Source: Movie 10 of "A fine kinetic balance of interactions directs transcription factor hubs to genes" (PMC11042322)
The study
The authors use live light-sheet imaging, single-molecule tracking and genomics in early Drosophila embryos to ask how Zelda, a transcription factor that gathers in local high-concentration nuclear "hubs", is localized, and what its DNA-binding and disordered domains contribute.

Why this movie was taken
It is one of a set of long recordings of Zelda forms. The embryo is ZF5/+: the mNeonGreen-tagged Zelda (green) carries a mutation in its fifth zinc finger (two cysteines to serines) that stops recognition of its usual DNA motifs in vitro; wild-type Zelda is also present. Green reports only the tagged protein. One panel shows a 3D rendering of a lattice light-sheet volume inside a box; round green objects are nuclei. It covers nuclear cycles 12–14. Methods give 0.3 µm z-steps and about 5.5 s between stacks; the printed clock (h:min:s) runs from 0 to 1:08:14. Scale bar 5 µm. No genotype is printed; identification rests on caption and file number.

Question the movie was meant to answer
How is the mutant protein distributed within nuclei when wild-type Zelda is also present, and does this distribution vary over time and between nuclear cycles?

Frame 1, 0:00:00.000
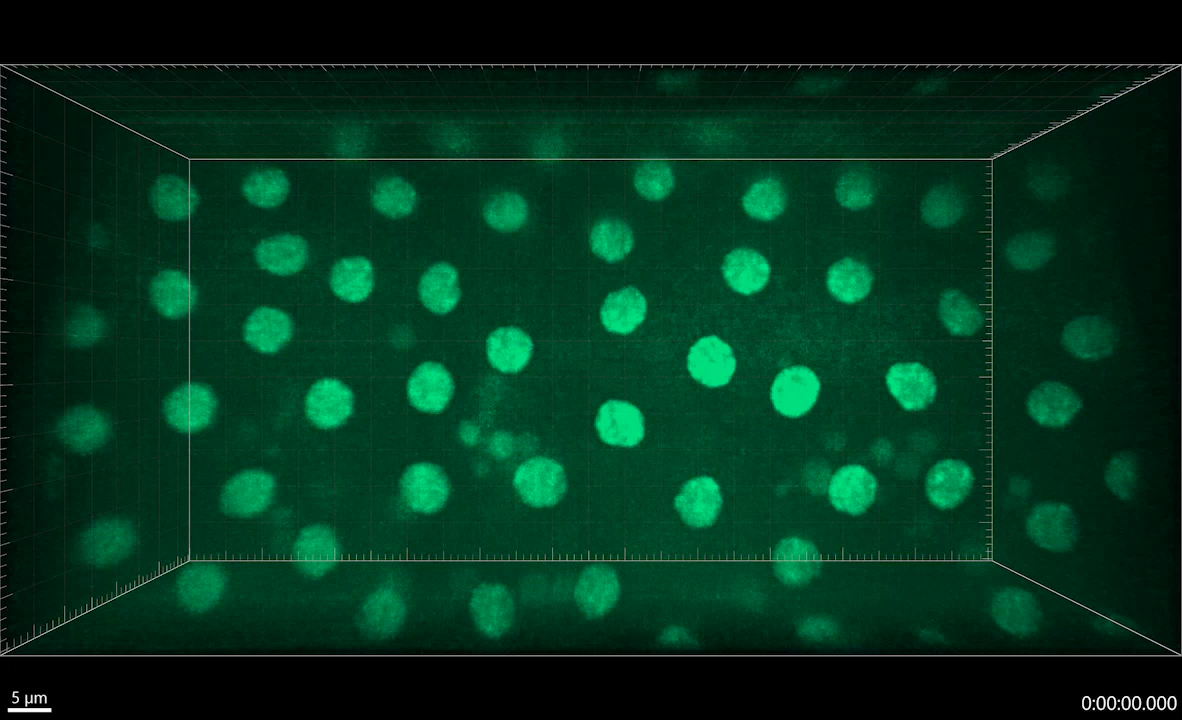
The embryo is still a syncytium: its nuclei share one cytoplasm beneath the surface and divide almost in synchrony, with no membranes between them. Zelda, made from maternal mRNA, enters these nuclei, binds its DNA motifs and helps open chromatin for the first wave of zygotic transcription. In other work, wild-type Zelda concentrates in many small, short-lived hubs and leaves chromosomes at mitosis. Here the tagged copy has a disabled fifth zinc finger, while untagged wild-type Zelda can still occupy its sites. The movie therefore asks whether the mutant can join hubs through its remaining domains or its partners, or instead goes elsewhere in the nucleus.

The nuclei are now in interphase, presumably of cycle 12, given the start of the recording and their wide spacing. They are rounded, about 5–6 µm across, and mutant Zelda is much stronger inside them than in the cytoplasm, so nuclear import and retention do not require the intact finger. Within them the protein is broadly spread and mottled, with a few darker gaps but no clearly dominant focus; the rendering may hide small hubs in the brightest nuclei. Fainter, smaller bodies beside some nuclei could be deeper nuclei or cytoplasmic accumulations; this frame cannot distinguish them.

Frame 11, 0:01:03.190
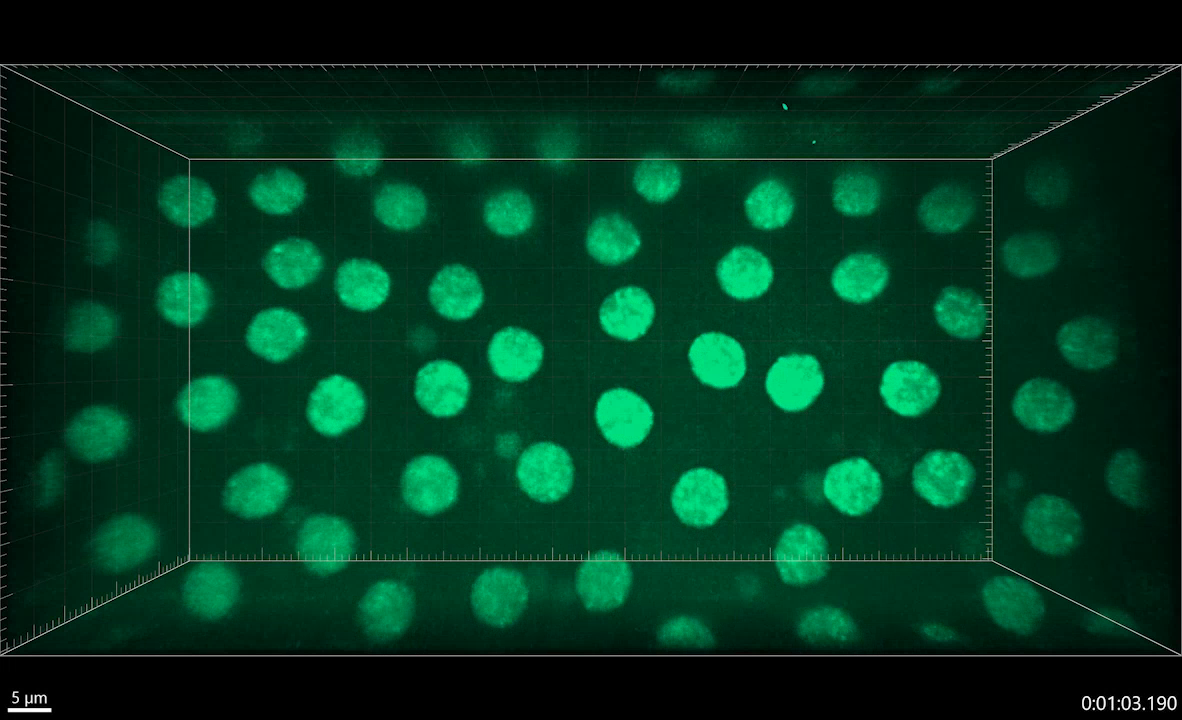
The nuclei are in early interphase, swelling and importing protein soon after mitosis. Over about a minute they widen steadily from roughly 5.4 to 6.5 µm, about two-thirds more volume if they grow equally in all directions, and uneven outlines become rounder. Mutant Zelda brightens slightly inside them even as they enlarge, while the cytoplasm darkens, so import is outpacing dilution and probably drawing down a shared cytoplasmic pool, and chromatin is presumably decondensing as the envelopes expand.

The faint bodies between nuclei mostly fade instead of filling. That weakens my suggestion that they were ordinary deeper nuclei and favours transient cytoplasmic accumulations, although movement out of the volume remains possible.

Inside several nuclei the mottling is now joined by small bright spots, some near the rim. The mutant is therefore not spread uniformly, but whether these spots are Zelda hubs shared with wild-type protein or other chromatin sites, such as heterochromatin, cannot be told from this signal alone.

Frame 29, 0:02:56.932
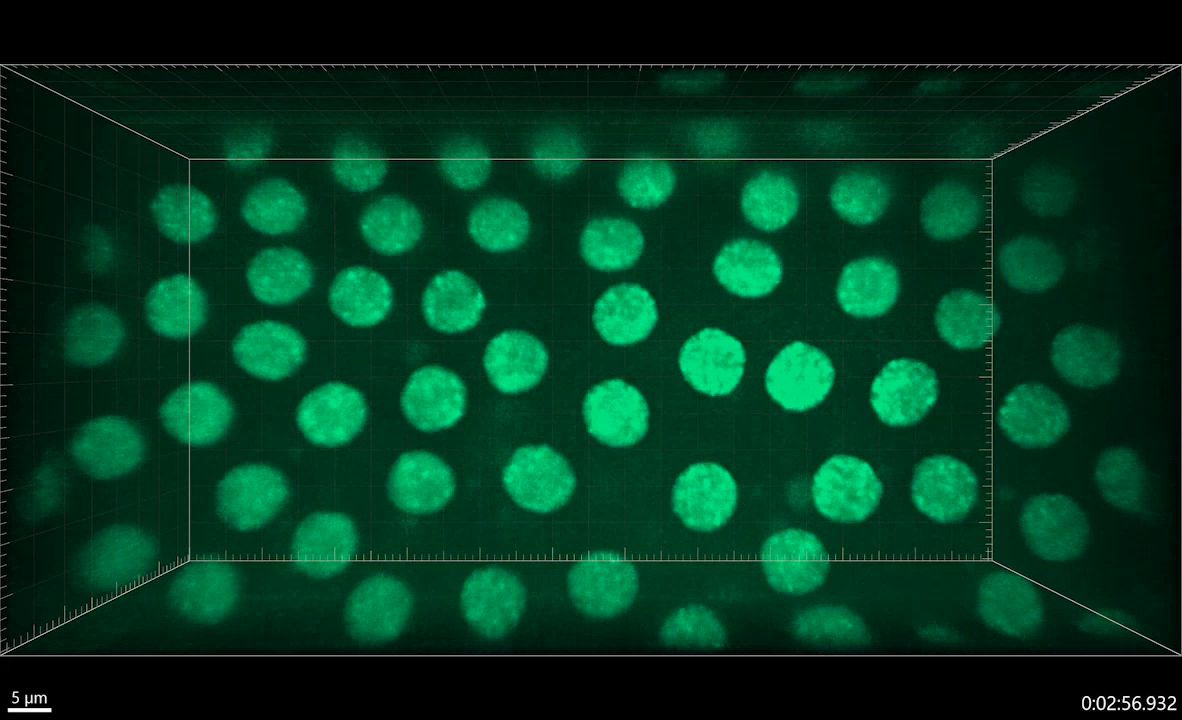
The nuclei keep swelling through early interphase, but more slowly: diameters rise from about 6.5 to 7.5 µm over nearly two minutes, roughly half the earlier rate. If they grow equally in all directions, that still adds about half again to their volume. Mutant Zelda dims only slightly, so import probably continues, since a fixed amount would have diluted further, but growth now slightly outpaces it, perhaps because the cytoplasmic pool is running down; the cytoplasm is a little darker. Mottling now shows in central nuclei that looked almost solid, but their signal had exceeded the display range, so the unevenness may have been there all along.

The faint bodies between nuclei have nearly vanished, again favouring transient cytoplasmic accumulations, though one persists beside a nucleus.

Inside the nuclei, the mutant remains in a fine grain of small spots, some near the rim, whose pattern keeps changing; one nucleus has a darker centre ringed by spots, perhaps a region that excludes Zelda. No single focus takes over. Such short-lived patches would fit hubs shared with wild-type Zelda, but nuclear rotation and sampling noise could also reshuffle the pattern.

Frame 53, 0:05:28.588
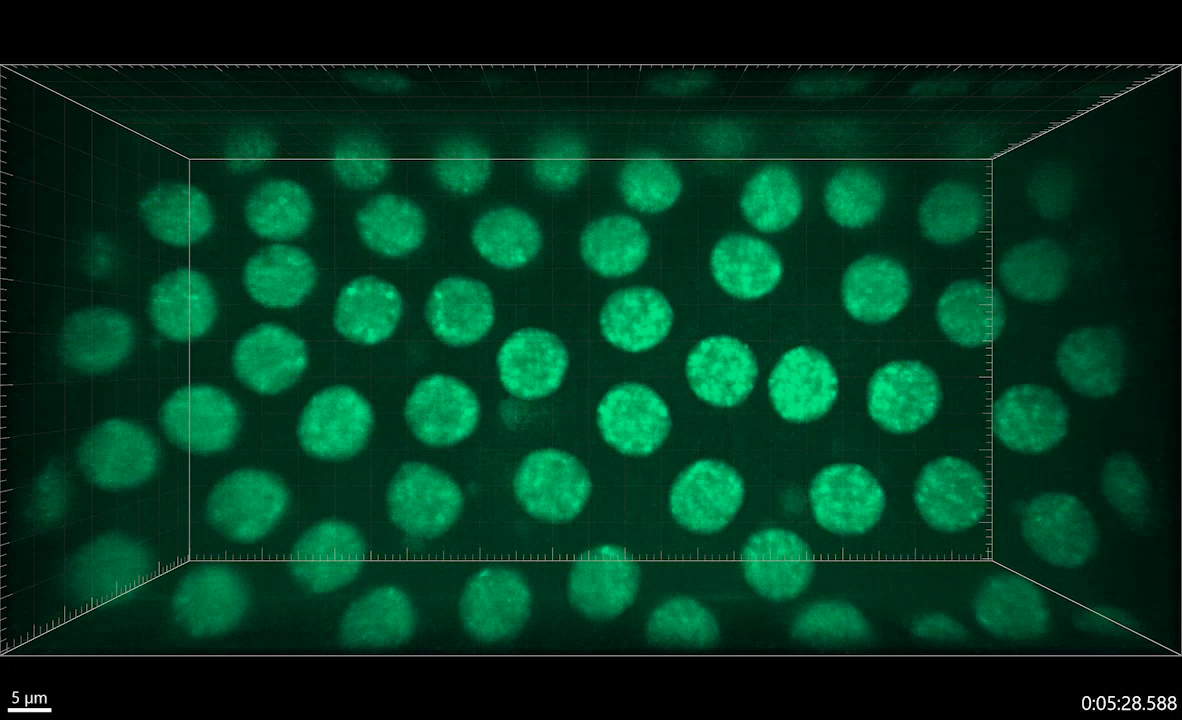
The nuclei are still in interphase and still growing, but more slowly: diameters go from about 7.5 to 8.1 µm in two and a half minutes, a little over a quarter more volume if growth is equal in all directions. Most are now nearly circular, and none shows the loss of nuclear signal expected at mitosis. Mutant Zelda dims modestly, so dilution by growth probably outpaces continuing import, though bleaching could contribute.

The dimming helps to expose a coarser mesh of mutant-rich patches and darker gaps in the central nuclei. Two neighbouring nuclei keep bright spots around a dimmer interior for about two minutes. Rim enrichment there is therefore sustained, even though individual spots cannot be followed. Sampling noise alone is a poor explanation; hubs or particular chromatin regions, such as heterochromatin, remain possible.

A faint body reappears beside one central nucleus and persists for over a minute, weakening my preference for transient cytoplasmic accumulations; a deeper nucleus moving into range is again plausible.

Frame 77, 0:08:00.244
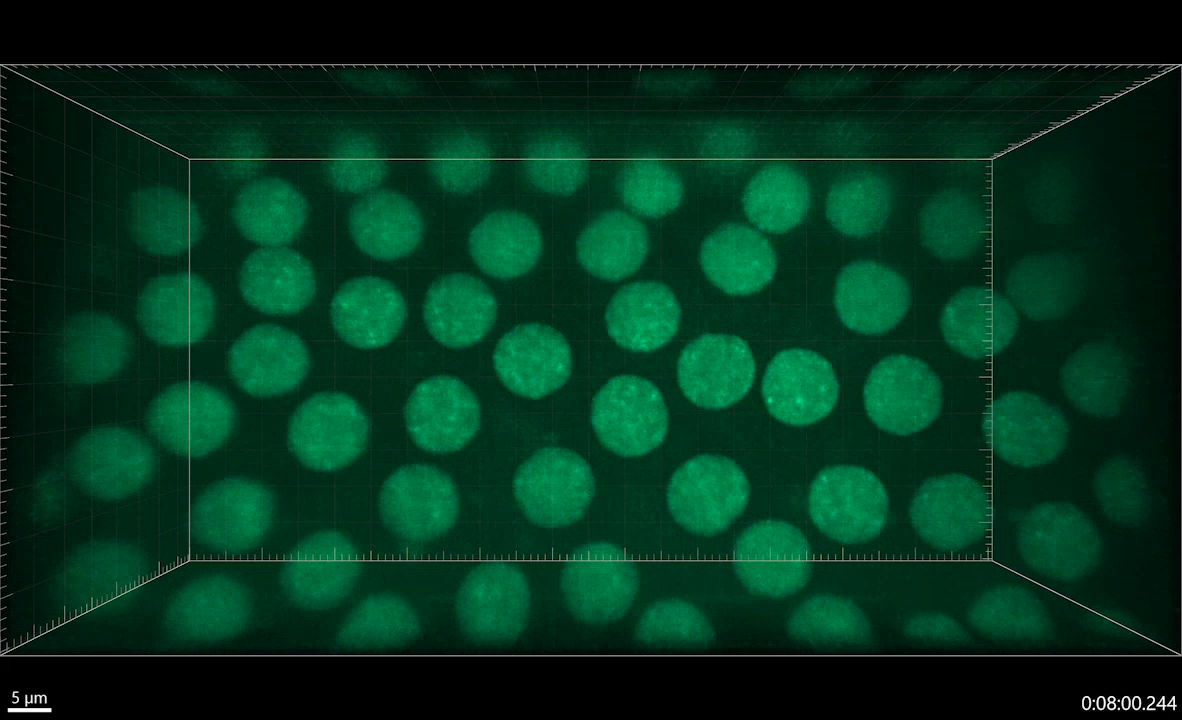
The nuclei appear to be nearing the end of interphase, with mutant Zelda shifting from patches to a more even spread through the nucleoplasm. The mesh of patches and gaps persists for well over half the interval, weakens, then largely smooths out in the last 50 seconds, nearly together across the field. Such a coordinated loss fits cell-cycle-driven release from chromatin or hubs before mitosis. In other work, wild-type Zelda appears to stay with chromatin until the end of prophase (PMC6307861), so release while nuclei are still sharply bounded may be early for this protein. Dimming alone could lower contrast, but the patches lose contrast even relative to the nuclear background.

The envelopes still seem to retain most of the protein: outlines are round and distinct, and the cytoplasm has barely brightened. Nuclear signal nevertheless falls by about a quarter as the patches disperse. Diameters rise from about 8.1 to 8.7 µm, so dilution contributes, while dispersal of patches would also lower the brightest signal; bleaching or the start of leakage is possible.

A few small spots remain in some nuclei, so release is incomplete or some sites hold the mutant longer. Sustained rim enrichment has mostly gone, making a fixed attachment there less likely.

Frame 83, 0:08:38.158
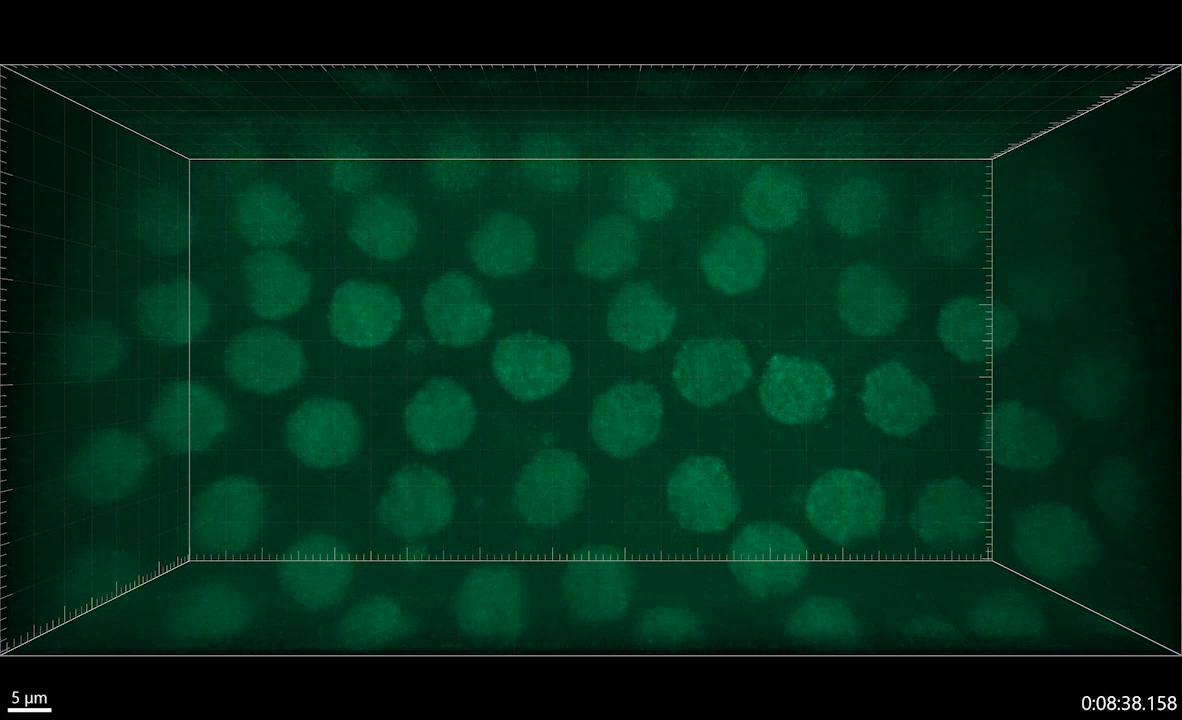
The nuclei are now entering mitosis, and mutant Zelda is leaving them for the shared cytoplasm. The last bright spots fade first, within about 12 seconds. Nuclear signal then falls increasingly fast across the field while the cytoplasm brightens slightly. Bleaching or dilution would not brighten the cytoplasm, so the envelopes are probably becoming leaky and import is failing. Release from chromatin or hubs thus seems to lead escape from the nucleus, although the two overlap.

Round outlines become scalloped, some with notches, and nuclei shrink from about 8.7 to 8.2 µm. In other work, fly embryo envelopes open first near the spindle poles and otherwise partly persist; the notches may mark centrosomes and microtubules pressing in, though neither is labelled.

A fine grain remains in some central nuclei, including at the rim, but no condensed chromosome shapes stand out, so the mutant shows no strong mitotic retention yet. Faint bodies reappear between nuclei; their identity is still unresolved.

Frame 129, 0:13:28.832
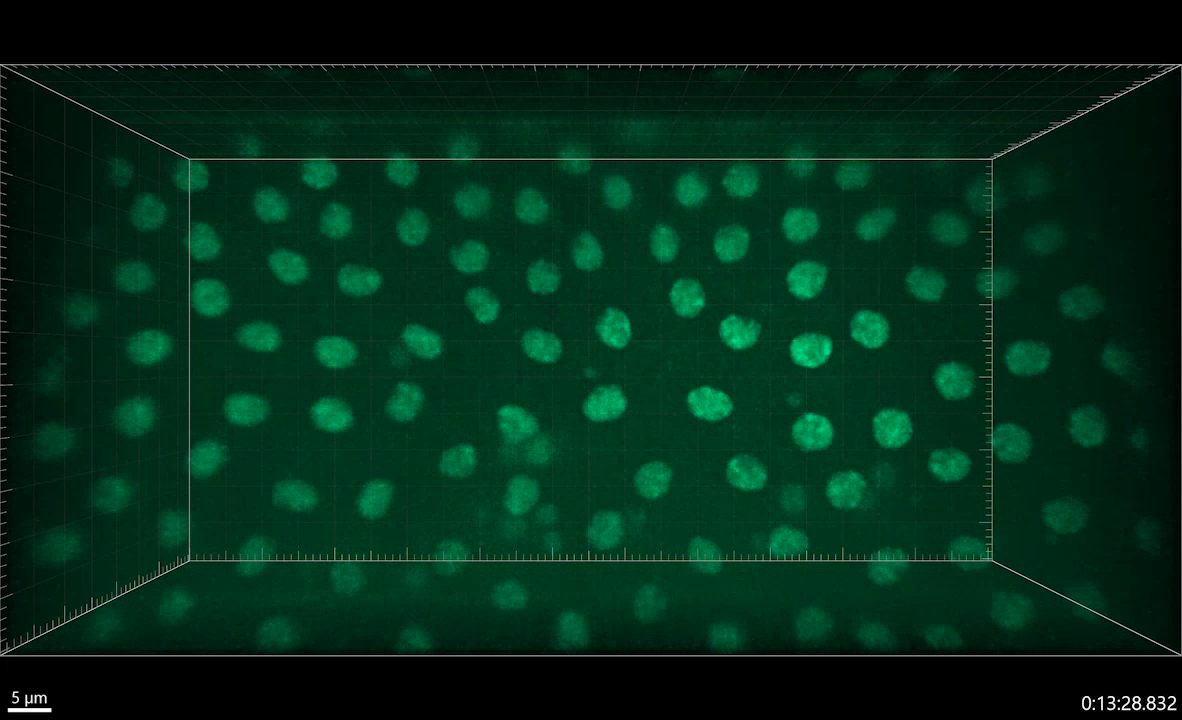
The embryo has completed a synchronous mitosis, presumably from cycle 12 to 13: about twice as many nuclei are now present, each roughly 4 µm across, often oval and closer together. Mutant Zelda leaves almost every parent nucleus within 50 seconds and stays dispersed for about three minutes. A few residual grains linger briefly, but no chromosome plates light up, so strong mitotic retention is not evident, as for wild-type Zelda in other work.

Daughter nuclei first appear as faint patches in part of the field, then fill across it within 50 seconds while the cytoplasm darkens. Rapid reimport of the released pool is more plausible than new synthesis. Bright patches and gaps are already present, so mutant Zelda becomes unevenly distributed soon after re-entry, perhaps through hubs or compact chromatin.

Several faint bodies persist through mitosis and brighten before the daughters. They might be out-of-step nuclei with intact envelopes, or condensates fed by cytoplasmic Zelda; for these, "transient" now looks wrong.

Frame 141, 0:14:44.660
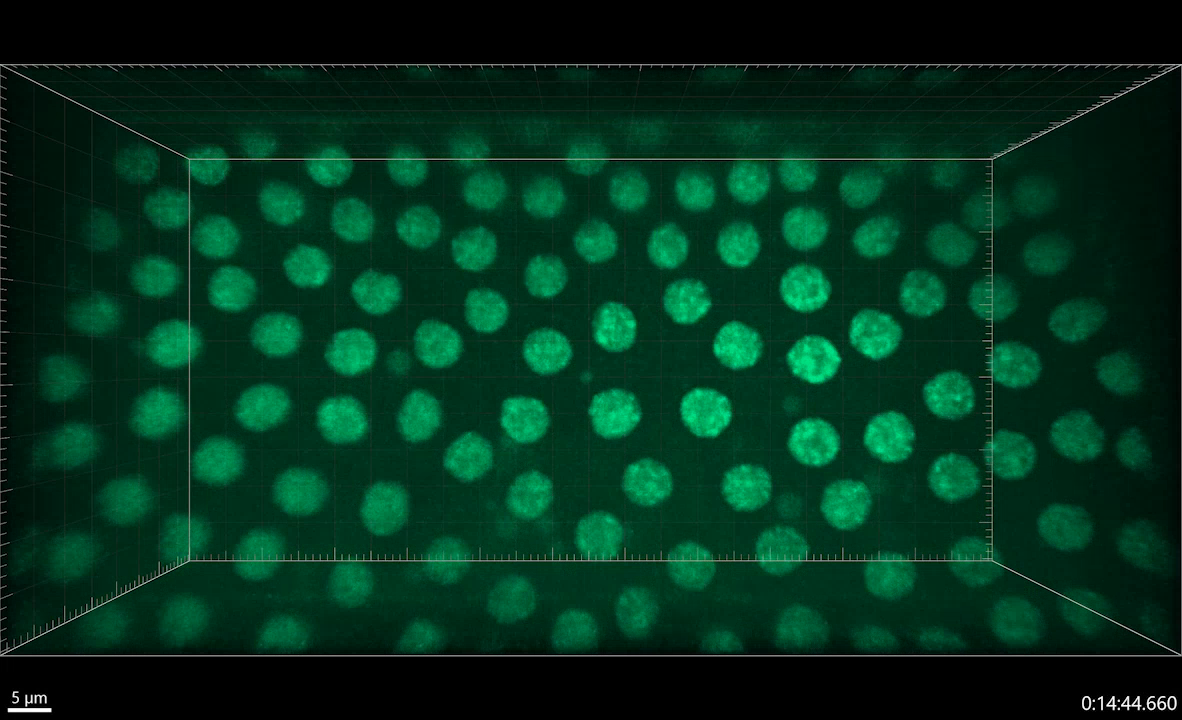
The daughter nuclei are in early interphase of what is presumably cycle 13, swelling and rapidly reloading mutant Zelda. In 76 seconds they widen from roughly 4–4.5 to 5.5 µm and most ovals round up, about doubling in volume if growth is equal in all directions. The signal rises or holds while the cytoplasm darkens steadily, so import outpaces dilution and the nuclei are probably drawing down the shared pool. Nuclei that began dimmer brighten mainly in the first 40 seconds, consistent with a slightly later mitotic exit there.

As the nuclei expand, the mutant keeps a grain of bright patches and darker gaps, clearest in the brightest nuclei, with no dominant focus. Patchiness therefore returns well before full size, as in the previous cycle, though hubs and chromatin texture remain indistinguishable.

Most faint bodies dim as the nuclei fill. One stays round, about 2.5 µm across, beside a nucleus without matching its growth or brightness, which argues against a healthy, merely delayed nucleus; a defective nucleus or a condensate remains possible.

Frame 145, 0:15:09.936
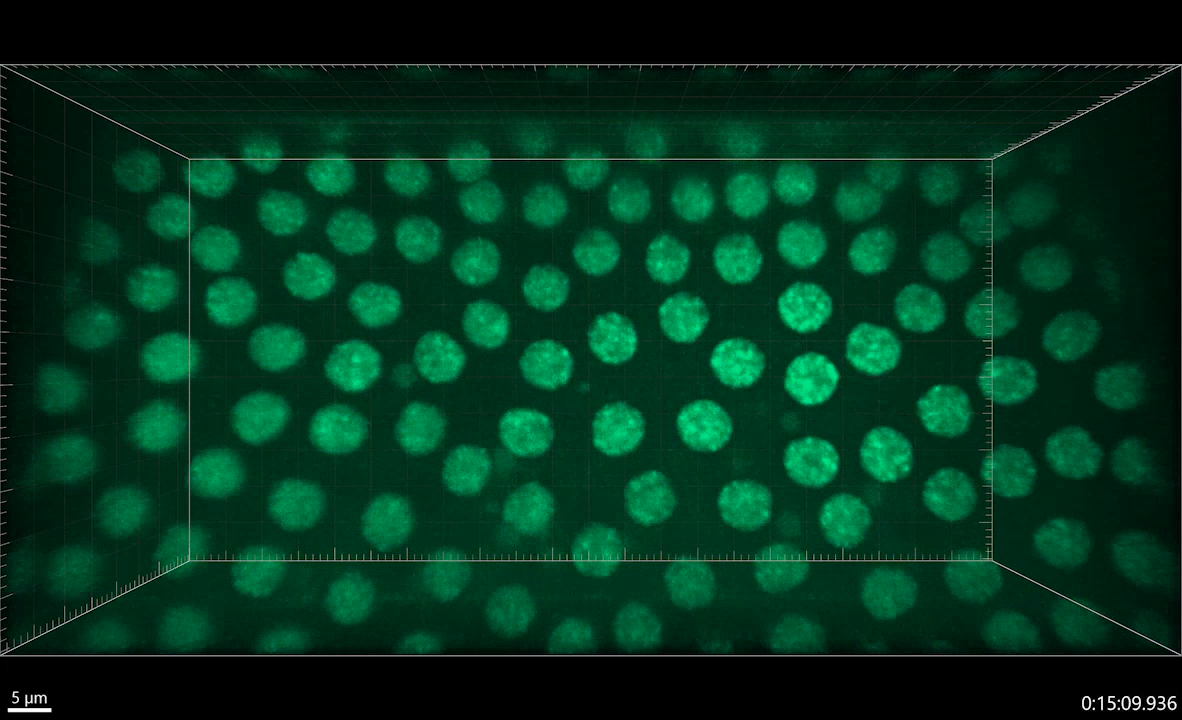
The cycle-13 nuclei are still in early interphase, swelling and importing mutant Zelda with little sign of slowing. Their diameters rise from about 5.6 to 6 µm in 25 seconds, roughly a fifth more volume if growth is equal in all directions. Nuclear signal nearly holds while the cytoplasm darkens slightly, so import now approximately balances dilution rather than clearly outpacing it.

Within the larger nuclei, mutant Zelda still forms bright patches separated by darker gaps, now somewhat easier to resolve, perhaps as chromatin spreads out. Small spots, some at the rim, change noticeably within about 12 seconds, and none becomes dominant. That fits short-lived hubs, but nuclear rotation or sampling noise could also rearrange them.

The nuclei shift together by 1–2 µm, through cortical flow or embryo drift. The round, 2.5 µm body moves with its neighbours without growing or filling, so it probably lies among them; its identity remains open.

